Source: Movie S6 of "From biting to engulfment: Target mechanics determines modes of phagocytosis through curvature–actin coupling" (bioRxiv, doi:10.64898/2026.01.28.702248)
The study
The authors combine computer simulations of two deformable vesicles with experiments on living cells to ask whether the mechanical properties of a target affect how a phagocyte handles it.

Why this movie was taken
It is one of several examples of live macrophages meeting cancer cells. J774A.1 mouse macrophages stably express Lifeact-mScarlet3, which labels filamentous actin (pseudo-coloured green). Raji human B lymphoma cells were loaded with the viability dye calcein AM, which fills the cytoplasm of live cells (pseudo-coloured magenta). Anti-CD20 (rituximab) and anti-CD47 antibodies were added to the medium. The stiffness of the individual lymphoma cells was not known. Single panel, spinning-disk confocal, 40x oil objective, 37°C; whether each frame is one plane or a projection is not stated. Images were taken every 20 s; the printed clock (h:min:s) runs from 00:00:00 to 00:29:00. Scale bar 10 µm.

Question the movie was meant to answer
How do a macrophage and an antibody-coated lymphoma cell interact over time, and what happens to the macrophage's actin and to the target cell?

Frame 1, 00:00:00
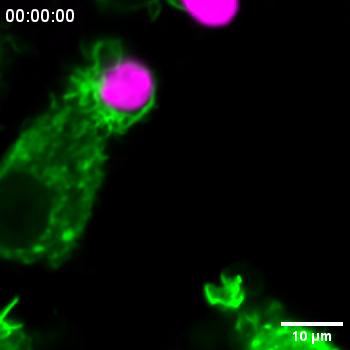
A J774A.1 macrophage is already gripping a live Raji lymphoma cell as the movie opens, so first contact came earlier. Rituximab binds CD20 on the lymphoma cell and exposes its Fc tail to the macrophage's Fcγ receptors. Anti-CD47 should block the inhibitory CD47–SIRPα "don't eat me" signal. In other work, clustered Fcγ receptors signal through Syk, PI3K and Rho-family GTPases to assemble branched actin, which pushes membrane around the target as a phagocytic cup. A soft target may deform under that force, and the macrophage may swallow it whole or only bite off a piece (trogocytosis). The experiment can show which happens here, although this cell's stiffness is unknown.

The macrophage has polarised its actin toward the target: Lifeact is densest, in spiky folds, at the contact, and weaker through the elongated body, where a large dark region is probably the nucleus. A thin actin sheet already runs along the target's outer flank, and a looped ruffle rises beside it, consistent with a partly advanced cup; one frame cannot show whether it is closed. The Raji cell is round, about 8 µm across and filled with calcein, so its membrane is intact and it is not visibly squeezed. A second calcein-filled Raji cell lies nearby, next to a thin actin-rich process.

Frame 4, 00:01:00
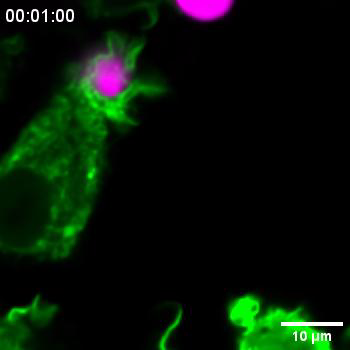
The macrophage has reorganised its grip rather than simply closing the cup. Within 20 s the smooth actin sheet on the target's outer flank gives way to a crown of spikes, several micrometres long, which keep changing shape and thicken into fewer, broader projections by 00:01:00. These are probably filopodia or ruffle folds cut edge-on, built by fast actin assembly downstream of Fcγ receptors. Many point away from the target, so the earlier sheet was not a steadily advancing cup rim.

The Raji cell's sharp 8 µm disc becomes a smaller bright core within a dim calcein haze, with actin overlapping it. The macrophage may be squeezing or tilting it, but a shift out of the focal plane would look similar, so neither deformation nor biting is established. The retained calcein argues against wholesale lysis.

A neighbouring macrophage, with no labelled target in view, folds a bright ruffle back toward its body, showing that this actin machinery is also active without visible prey.

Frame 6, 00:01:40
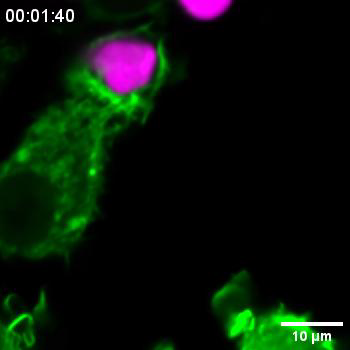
The macrophage is again holding the lymphoma cell in a cup-like actin collar, and the target is no longer round. By 00:01:40 the outward spikes have mostly given way to a dense Lifeact band under the target, a curved sheet along its outer flank and a faint arc over its far side. Fast actin turnover probably lets the macrophage retract projections and rebuild them along the target. A dark gap of about 1 µm separates the flank sheet from the calcein, so tight adhesion there is not shown, nor is cup closure.

The Raji cell's section widens to about 10 × 9 µm, larger than at the start, so its earlier shrinkage was probably a shift in the optical section, not lost volume. It now tapers toward the macrophage, with flattened sides. Pulling or squeezing by the cup could do this, though an oblique section could contribute. The centre of the target lies about 3 µm farther from the macrophage's nucleus, but its nearest edge only about 1 µm, so much of that shift is the section growing. It is at least not being drawn in, and its strong calcein indicates an intact membrane.

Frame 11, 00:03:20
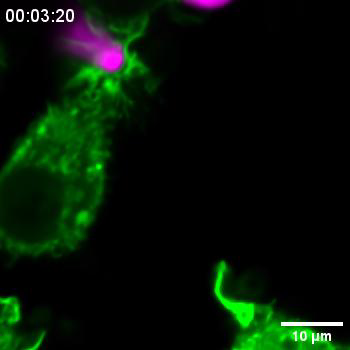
The lymphoma cell is narrowing where the macrophage holds it. From a broad oval at 00:02:00 it narrows steadily and by 00:03:00 has a compact calcein-bright lobe, about 4.5 µm across, against the macrophage's actin, with a dim, blurred part trailing away. Pulling or pinching by the cup could make such a lobe, as in the early stages of trogocytosis. The lymphoma cell could also shape itself: rituximab-coated Ramos B cells reversibly form a rituximab-rich tail, or uropod, that macrophages hold (PMC3022012). Tilting remains possible too, because the dim part probably lies out of focus. No severed fragment is visible.

The held edge shifts about 3 µm, mostly sideways, and ends only 1–2 µm farther from the macrophage's nucleus. The macrophage holds on through a narrow, spiky actin neck whose projections rearrange every 20 s; the flank sheet re-forms at 00:02:20, then breaks into branches. A faint cell beyond the target, probably a second macrophage, now has Lifeact branches reaching the lobe. It may be pulling too, so the far-side arc I earlier assigned to the cup could be its own.

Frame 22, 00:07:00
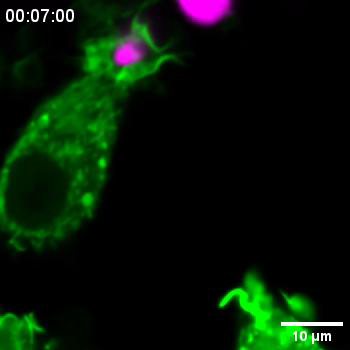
The macrophage has turned its spiky grip into an actin collar around the calcein-bright lobe, so engulfment or pinching of this part looks more likely. By 00:05:20 short spikes surround the lobe, and by 00:06:20 Lifeact forms a ring continuous with the neck. At 00:07:00 two long arms flank the lobe with a gap between them on the far side, so the cup is not visibly closed. Branched-actin assembly under antibody-engaged Fcγ receptors probably builds these arms.

The lobe's section shrinks to about 2.5–3 µm as its dim trailing part fades, then regrows to about 4.5 µm with a new haze beside it. This reversal suggests that the section shifted through a larger target, and argues against steady constriction or a completed bite. The macrophage's nucleus has crept about 2 µm toward the target, but their separation is essentially unchanged.

The neighbouring macrophage's ruffle curls into a ring at 00:04:40 and reopens, resembling a transient macropinocytic cup without visible prey.

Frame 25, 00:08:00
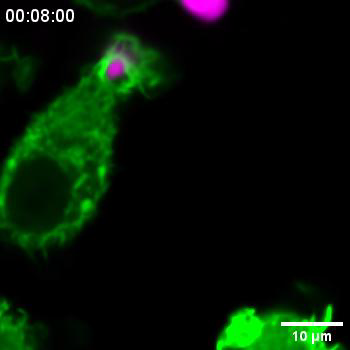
The macrophage is now drawing the gripped part of the lymphoma cell inward, the first clear reversal of its earlier outward drift. The calcein-bright lobe moves about 3 µm toward the macrophage's body over the minute, while the nucleus barely shifts. Retraction of the actin-rich neck, probably myosin-assisted, could pull it in.

The macrophage also reshapes its cup. One arm sweeps outward as a long curved sheet at 00:07:20, fades into a loop, then gives way to short folds. Meanwhile Lifeact tightens around the lobe, and a looser actin arc now spans the far side of the dim calcein part. This arc lies apart from the faint cell beyond, so it probably belongs to the holding macrophage. Engulfment looks likelier, but one section cannot prove closure.

The bright lobe narrows to about 3 µm, yet the dim haze remains beside it, so no severed bite is shown.

The neighbouring macrophage's ruffle collapses into a dense actin mass, again without visible prey.

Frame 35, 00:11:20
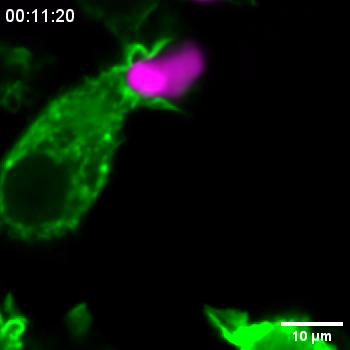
The macrophage first draws the gripped lobe further in, then the lymphoma cell swings back outward, live and still connected to the grip. Until 00:10:40 the macrophage holds a dim, 2–3 µm calcein lobe about 2 µm deeper in its actin-rich tip, while fans of spikes and a brief faint sheet spread around the target. From 00:10:00 to 00:10:40 a thick Lifeact process also links this tip to the faint macrophage beyond. At 00:11:00 the lobe enlarges into a body about 8 × 5 µm with a dim, drawn-out far part, and by 00:11:20 this is about 12 × 6 µm. Because it grows from the held lobe in consecutive frames, it is almost certainly the original target tilting or lifting into the section. Growth this fast is implausible, and the strong calcein argues against lysis.

Lifeact now flanks only the target's base, with a looped ruffle on one side and a thin arm on the other; the far end is bare. The cup is therefore open, and engulfment has not followed the inward pull. The target's nearest edge has moved 2–3 µm outward in 40 s; pushing by the cup could contribute besides the tilt. No calcein fragment remains where the lobe sat, so no completed bite is shown.

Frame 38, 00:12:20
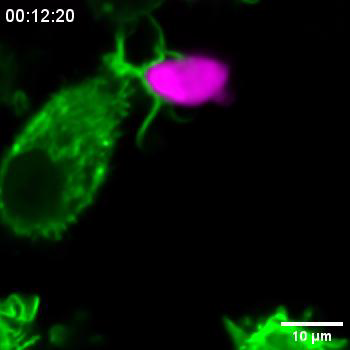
The macrophage is losing broad contact with the lymphoma cell and now holds it through a thin actin tether. At 00:11:40 a looped sheet still reaches along the target's flank, but by 00:12:00 the Lifeact sheets fit closely around only the gripped end and splay away beyond it. By 00:12:20 a shallow actin cup caps that end, joined to a dense actin knot by a stalk a few micrometres long. The target's near end has moved about 3 µm, ending about 2 µm farther from the macrophage's nucleus, so the earlier inward pull has not lasted. The growing stalk could be pushing the target away, or could be stretched by a target that is moving itself. The freed arms probably ruffle outward because they lack continuous Fcγ receptor engagement with the target.

The Raji cell's dim outer part brightens until calcein is nearly even across a 13 × 8 µm oval, and its slight waist disappears. Tilting into the section, perhaps with elastic relaxation, could explain this. Its tapered held end suggests tension, though a B cell can taper on its own; no bite or lysis is visible.

Thin actin processes also run toward the faint cell beyond. The tether, however, joins the knot at this macrophage's tip, so it owns at least this grip.

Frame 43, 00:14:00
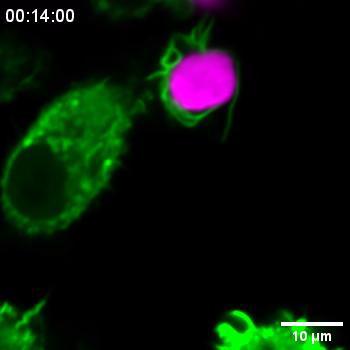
The macrophage has rebuilt the cup it seemed to be losing, so the retreat to a tether was temporary. The stalk broadens into a fan against the target by 00:13:00, and by 00:13:20 a dense Lifeact cup spans its near side. By 00:14:00 layered sheets wrap the near side and base, and a thin process runs along the far flank before veering away. Renewed Fcγ receptor engagement probably drives this assembly, but the cup is not continuous and closure is not shown.

The cup advances without pulling the target in. The Raji cell's near end moves nearly 4 µm, mostly around the macrophage, and is only about 1 µm farther from its nucleus. A gap of 5–6 µm nevertheless opens between target and macrophage body, crossed by faint Lifeact strands. The macrophage therefore seems to hold its prey at arm's length on an extended protrusion, though actin spikes toward the cell beyond leave a second macrophage's contribution possible.

The Raji cell shortens from about 13 × 8 to 11 × 10 µm and loses its tapered end. Elastic recovery after tension eased would fit, as would rotation. Strong calcein and no visible fragment argue against lysis or a completed bite.

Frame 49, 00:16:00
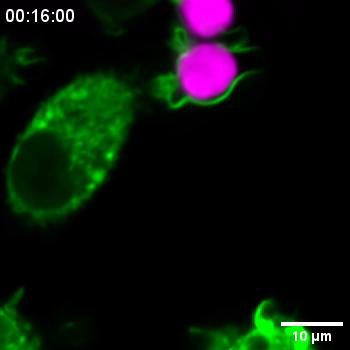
The macrophage cup fails to close and partly peels away, leaving the lymphoma cell round, live and outside. Lifeact hugs the target's near side, base and part of its outer flank most fully at 00:14:40. By 00:15:00 the near-side sheet has lifted off as a loop, then it crumples into folds and a dense ruffle. A thin sheet still follows the base at 00:16:00, but its tip bends outward instead of continuing around the target. Local loss of Fcγ receptor contact could free these sheets to ruffle, but receptor engagement is not visible here.

The Raji cell briefly points an actin-flanked tip away from the base at 00:14:40, perhaps from pulling or its own motility, then settles into a disc about 9 µm across. Elastic recovery would fit, as would rotation. The second Raji cell moves beside it, leaving a dark gap of about 1 µm; actin folds flank both, so the cells may be drawn together.

The macrophage's nucleus creeps only about 1 µm, and the target's nearest edge is 1–2 µm farther from it, so they are not closing. A dim Lifeact band still spans the 6–8 µm between the macrophage's tip and the cup. This macrophage therefore very probably owns the cup, on a neck that is thin or mostly out of focus.

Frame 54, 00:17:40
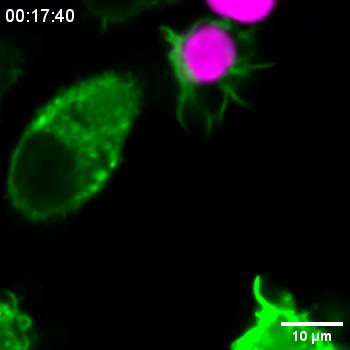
The macrophage's cup has broken up again, this time into a ring of free projections, while the lymphoma cell stays alive and outside. The Lifeact sheet under the target loosens at 00:16:20, buckles into folds at 00:16:40, and by 00:17:00 gives way to separate spikes pointing away from the target. A loop joining two of them at 00:17:20 suggests that some are ruffles cut edge-on. Actin is still being assembled, but much of it is pushing into empty medium instead of around the prey.

Adhesion persists on the near side, where Lifeact thickens from 00:17:20 over a dim calcein margin, as a sheet briefly arches between the two lymphoma cells. A fold reaching toward the macrophage's tip at 00:16:20 strengthens the case that this macrophage owns the cup.

The Raji cell stays nearly round, about 9 µm across, and shifts about 3 µm, not inward. The second Raji cell moves sideways and the gap between them widens, so my suggestion that they were being drawn together is not supported.

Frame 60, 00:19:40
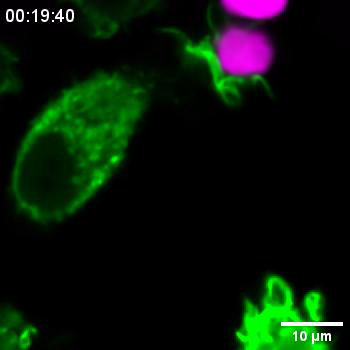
The macrophage turns its free spikes back into a nearly complete cup, then loses it again as the target is displaced outward. Projections beside the lymphoma cell fold into loops at 00:18:00 and form a sheet along its outer flank by 00:18:20. At 00:18:40 this sheet continues into a dense Lifeact band under the target, with an actin haze toward the macrophage's tip. Fast branched-actin assembly probably builds this cup, but the rim apparently fails to seal: it crumples at 00:19:00 and swings outward at 00:19:20.

By 00:19:40 actin grips only the near side and base, where Lifeact has been dense since 00:18:40, and is almost absent beyond. The Raji cell has jumped about 4 µm directly outward in 20 s, its nearest edge by 3 µm, and looks boxy, about 9 × 8 µm. Actin growing behind the target probably pushes it away once the outer arm lets go; a shift of the whole field is unlikely because the macrophage's nucleus hardly moves, but tilting could contribute. Its bright calcein and the absence of fragments argue against lysis or a bite.

A long process from the grip points toward the faint cell beyond without visibly joining it, while a dim Lifeact bridge runs back to this macrophage's tip, so the grip is very probably its own.

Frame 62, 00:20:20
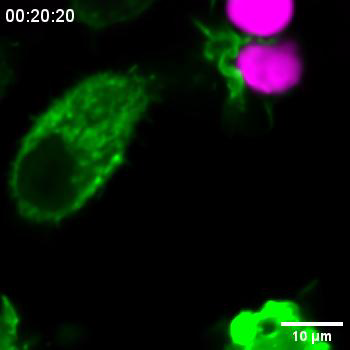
The macrophage's grip shrinks to its near side while the lymphoma cell moves away again. At 00:20:00 Lifeact still lines the target's near side, but the base sheet has splayed into a faint veil. By 00:20:20 the near-side band has buckled into S-shaped folds that touch the target over only a few micrometres. The folds suggest slack membrane rather than a taut tether, perhaps because fewer Fcγ receptors still hold antibody there. A slack link does not show the target being pulled; pushing from the near side would fit better.

The Raji cell shifts about 4–5 µm, of which about 2 µm is directly away from the macrophage's nucleus, which hardly moves. The second Raji cell shifts too, by nearly 3 µm, and faint actin lies in the gap between them, so shared handling or drift could explain part of the motion. The target rounds up, then looks slightly uneven with a dim margin; tilting would explain this. Strong calcein and no fragment still argue against lysis or a bite.

The neighbouring macrophage tightens a ruffle loop into a small ring, then folds it into its dense actin mass, which resembles macropinocytosis, though fluid uptake is not visible.

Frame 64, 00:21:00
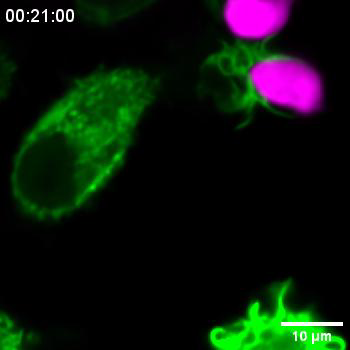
The macrophage rebuilds its grip on the lymphoma cell, whose held end is tapering again. By 00:20:40 the slack folds have smoothed into a thin Lifeact layer fitted to the target's near side, and by 00:21:00 a sheet follows the flank facing the second Raji cell. Renewed Fcγ receptor engagement probably guides this zippering. On the base, however, the thin arm stands off the target, and the far end is bare, so the cup is open.

The Raji cell lengthens from about 10 × 8 to 12 × 8 µm within 20 s, with its narrow end in the cup. It moves about 4 µm, largely sideways, and ends 1–2 µm farther from the macrophage's nucleus, while the second Raji cell slips back. Tension at the grip, squeezing by its sides, the B cell's own uropod or rotation would all fit. Calcein stays bright, with no fragment.

Actin loops and a faint veil, about 9 µm across, spread behind the cup. The 15 µm between it and the elongated macrophage looks dark but holds a dim, broad Lifeact band joined to that macrophage's tip. These folds therefore probably belong to its own far-extended, mostly out-of-focus protrusion.

The neighbouring macrophage unfolds its dense mass into tall ruffles and curled loops.

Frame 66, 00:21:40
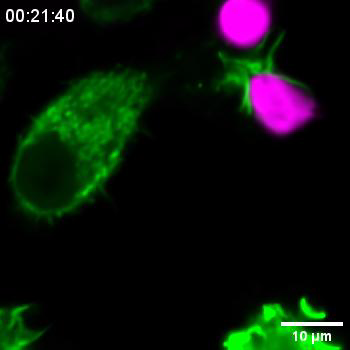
The macrophage keeps hold of one end of the lymphoma cell while the rest swings around that grip. The held end shifts only 1–2 µm, but the Raji cell's body swings about 3 µm toward its base side, mostly by 00:21:20. This pivot suggests a firm local attachment, perhaps with antibody-engaged Fcγ receptors concentrated there. The outward drift has reversed slightly: the target's centre is about 2 µm and its nearest edge about 1 µm closer to the macrophage's nucleus, which the pivot alone could explain.

Lifeact remains along the near side and as a thin arm on the flank facing the second Raji cell, partly lifted off at 00:21:20. The base arm fades and the far end stays bare, so engulfment has not advanced. Behind the cup, the loops and veil become thick folds, then a compact spiky fan. Such rapid loss favours transient ruffles, and the dim Lifeact band back to the elongated macrophage persists behind them.

The Raji cell changes from a tapered oval to an angular shape, about 11 × 8 µm, with a dim outer corner. Uneven cup tension could cause this, as could rotation or the B cell's own motility. Calcein stays bright, with no visible fragment.

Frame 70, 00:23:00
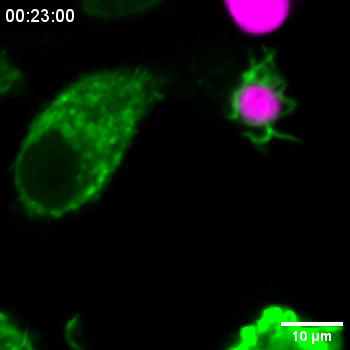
The macrophage is extending its cup around the gripped end of the lymphoma cell, although much of the new membrane still flares outward. Lifeact fits closely along the near side and base by 00:22:20. At 00:22:40 thin sheets and a long loop splay from that layer like petals, then fold into shorter ruffles. By 00:23:00 actin surrounds most of the calcein disc, but the far-side loop and base arc stand partly off it, so closure is not shown. Branched-actin assembly probably outpaces adhesion to the antibody-coated surface.

The Raji cell's section shrinks from about 11 × 9 to 6.5 µm, mainly because its outer part dims and disappears, while its near edge moves almost 2 µm inward. The macrophage's nuclear section stays steady and the second Raji cell's section widens, so the target itself probably tilted or was pulled out of plane. Faint calcein wisps at its base around 00:22:00–00:22:20 could be tugged membrane, but no detached fragment is visible, and lysis is not supported.

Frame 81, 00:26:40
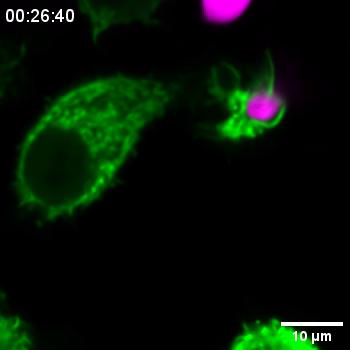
The macrophage tightens an actin collar around the gripped part of the lymphoma cell and draws it in, then opens the collar again without completing a gulp or bite. A slack loop at the base, seen at 00:23:40, is gone by 00:24:20, when Lifeact rings the calcein in this section. Within 20 s the ring starts splaying into spikes and then fans, so it was probably not a sealed phagosome.

The inward movement continues until 00:25:20, when the calcein lobe is about 4 µm closer to the macrophage's nucleus. During it most of the Lifeact lies on the lobe's outer side, as expected if the arms beyond it hook it inward. The lobe then moves back out about 3 µm as actin regathers behind it; by 00:26:40 dense, folded actin packs the near side and base, while a thin arm cradles the outer flank across a dark gap. Cause and effect cannot be separated here. The lobe's section shrinks from 6.5 to about 4.5 µm and regrows to about 5.5 × 4.5 µm, with dim calcein reappearing on its far side. Squeezing could contribute, but this reversal better fits a larger, intact cell tilting through the section.

The neighbouring macrophage raises and shortens tall spikes without visible prey.

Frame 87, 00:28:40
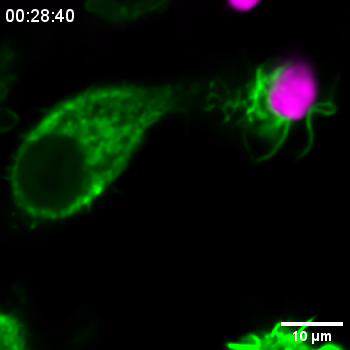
The macrophage packs actin behind the lymphoma cell as the cell moves outward, and its cup opens once more. At 00:27:00 a faint Lifeact loop encloses the calcein lobe and near-side Lifeact is denser than earlier in the movie, staying dense until 00:28:20. By 00:27:20 the loop gives way to two straight prongs that overshoot the target, and from 00:28:00 the sheets splay, ending as long, curled folds that touch the target only at their bases. Actin growing at the near side would push the target away, while the cup rim probably lacks enough antibody–Fcγ receptor engagement to stay zippered around it.

The Raji cell's section regrows to about 9 × 7 µm and its nearest edge moves about 5 µm farther from the macrophage's nucleus, which itself moves roughly 1 µm the other way. A whole cell tilting back into the section contributes to this, but the recession of the near edge suggests real displacement. No fragment is visible, so nearly 29 minutes in the target is still alive and outside.

Fine, looped actin strands now bridge much of the gap between the macrophage's tapered tip and the cup, brightening a dim band that already joined them. This supports one macrophage reaching out on a stretched, ruffled neck; retraction fibres are also possible.

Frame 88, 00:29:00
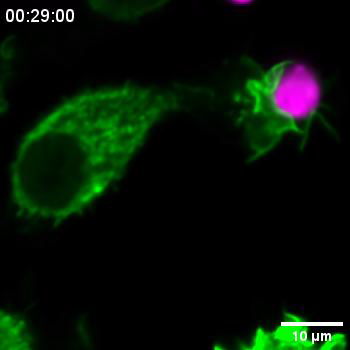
The macrophage ends the movie holding a live, unengulfed lymphoma cell far from its body, its cup being rebuilt on one side and failing on the other. In the last 20 s, thin layered Lifeact sheets rise along the target's near flank toward its far end, partly standing off it. At the base, the long curled folds become a broad, faint web and short, straight spikes pointing away. Actin assembly evidently continues, but the rim probably lacks the sustained Fcγ receptor engagement needed to surround the target.

The Raji cell keeps its calcein and oval section, about 8 × 7 µm, shifting less than 1 µm, so neither gulp nor completed bite is seen. A soft, yielding target could frustrate cup closure, but its stiffness is unknown.

The looped strands toward the macrophage break into puncta, while a faint extension reaches several micrometres from its tip. Dim Lifeact fills the rest of the roughly 17 µm between body and target, with none comparable toward the faint cell beyond. The cup is therefore very probably the end of this macrophage's own thin neck, mostly out of focus.

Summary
Rituximab on a Raji cell can engage macrophage Fcγ receptors, which in other work drive branched actin around a target, while anti-CD47 should lift the SIRPα brake. Here a macrophage repeatedly builds actin cups around a live Raji cell, yet none is shown to seal, and the target ends much farther away than it began. The macrophage already holds it at 00:00:00, grips a small calcein lobe from about 00:03:00 and draws that lobe in until about 00:10:40. At 00:11:00 a large cell body grows out of the lobe in consecutive frames, so this is almost certainly the same target tilting back into the section. Cups then form and collapse around 00:14:40, 00:18:40 and 00:24:20, their freed edges becoming ruffles and spikes. The target's distance from the macrophage's nucleus (26 µm at first, 22 µm at 00:10:40) rises to 41 µm by 00:21:00, falls to 32 µm by 00:25:20 and returns to 41 µm by the end. A dim actin neck joins body and cup to the last frame.

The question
The macrophage's actin concentrates at the contact and cycles between close-fitting sheets and free projections (00:08:00, 00:16:00, 00:29:00). The outcome that best fits is pushing, which is also how the movie's caption describes it: the live target is displaced outward rather than swallowed or bitten. In the paper's companion movies, a swallowed target becomes rimmed by macrophage actin inside the cell, and a bite leaves a separate calcein-filled droplet; neither appears here, though small or out-of-plane bites could be missed. The target changes shape repeatedly (tapered at 00:21:00, angular at 00:21:40), but cup forces, tilting and the B cell's own motility cannot be separated. Force was not measured and stiffness is unknown, so the movie alone cannot blame softness.

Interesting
1. The target moves out mainly when Lifeact is dense on its near side (00:19:40, 00:27:00) and in when Lifeact lies on its outer side (00:25:00). This suggests actin behind the target pushes and arms beyond it pull. The pattern is clear, the causation is not, and tilting contributes: distance and visible section grow together. Such displacement is unusual, since neutrophils pushed antibody-coated beads outward by only about 0.1 µm (PMC3029235). Volumetric imaging with force-reporting targets, and local inhibition of Arp2/3 or myosin II, would test it.

2. The cup repeatedly assembles and collapses, often within a minute. Its rim may lose receptor contact, or the target may yield beneath it. In other work, antibody-coated soft particles were squeezed without being engulfed, or suddenly released, more often than stiff ones (PMC8585483), while low cortical tension favoured biting (PMC12716991). Neither gulp nor bite succeeds here. Targets of measured stiffness and antibody density would separate these causes.

3. The lymphoma cell may not be passive. Rituximab-coated Ramos B cells crawl and form rituximab-rich uropods that macrophages grip (PMC3022012), which could explain the tapered held end and the pivot at 00:21:20. This is a guess for this Raji cell. Labelled rituximab would show whether antibody gathers at the held end, and immobilising the B cell's cortex would show whether the shapes persist.

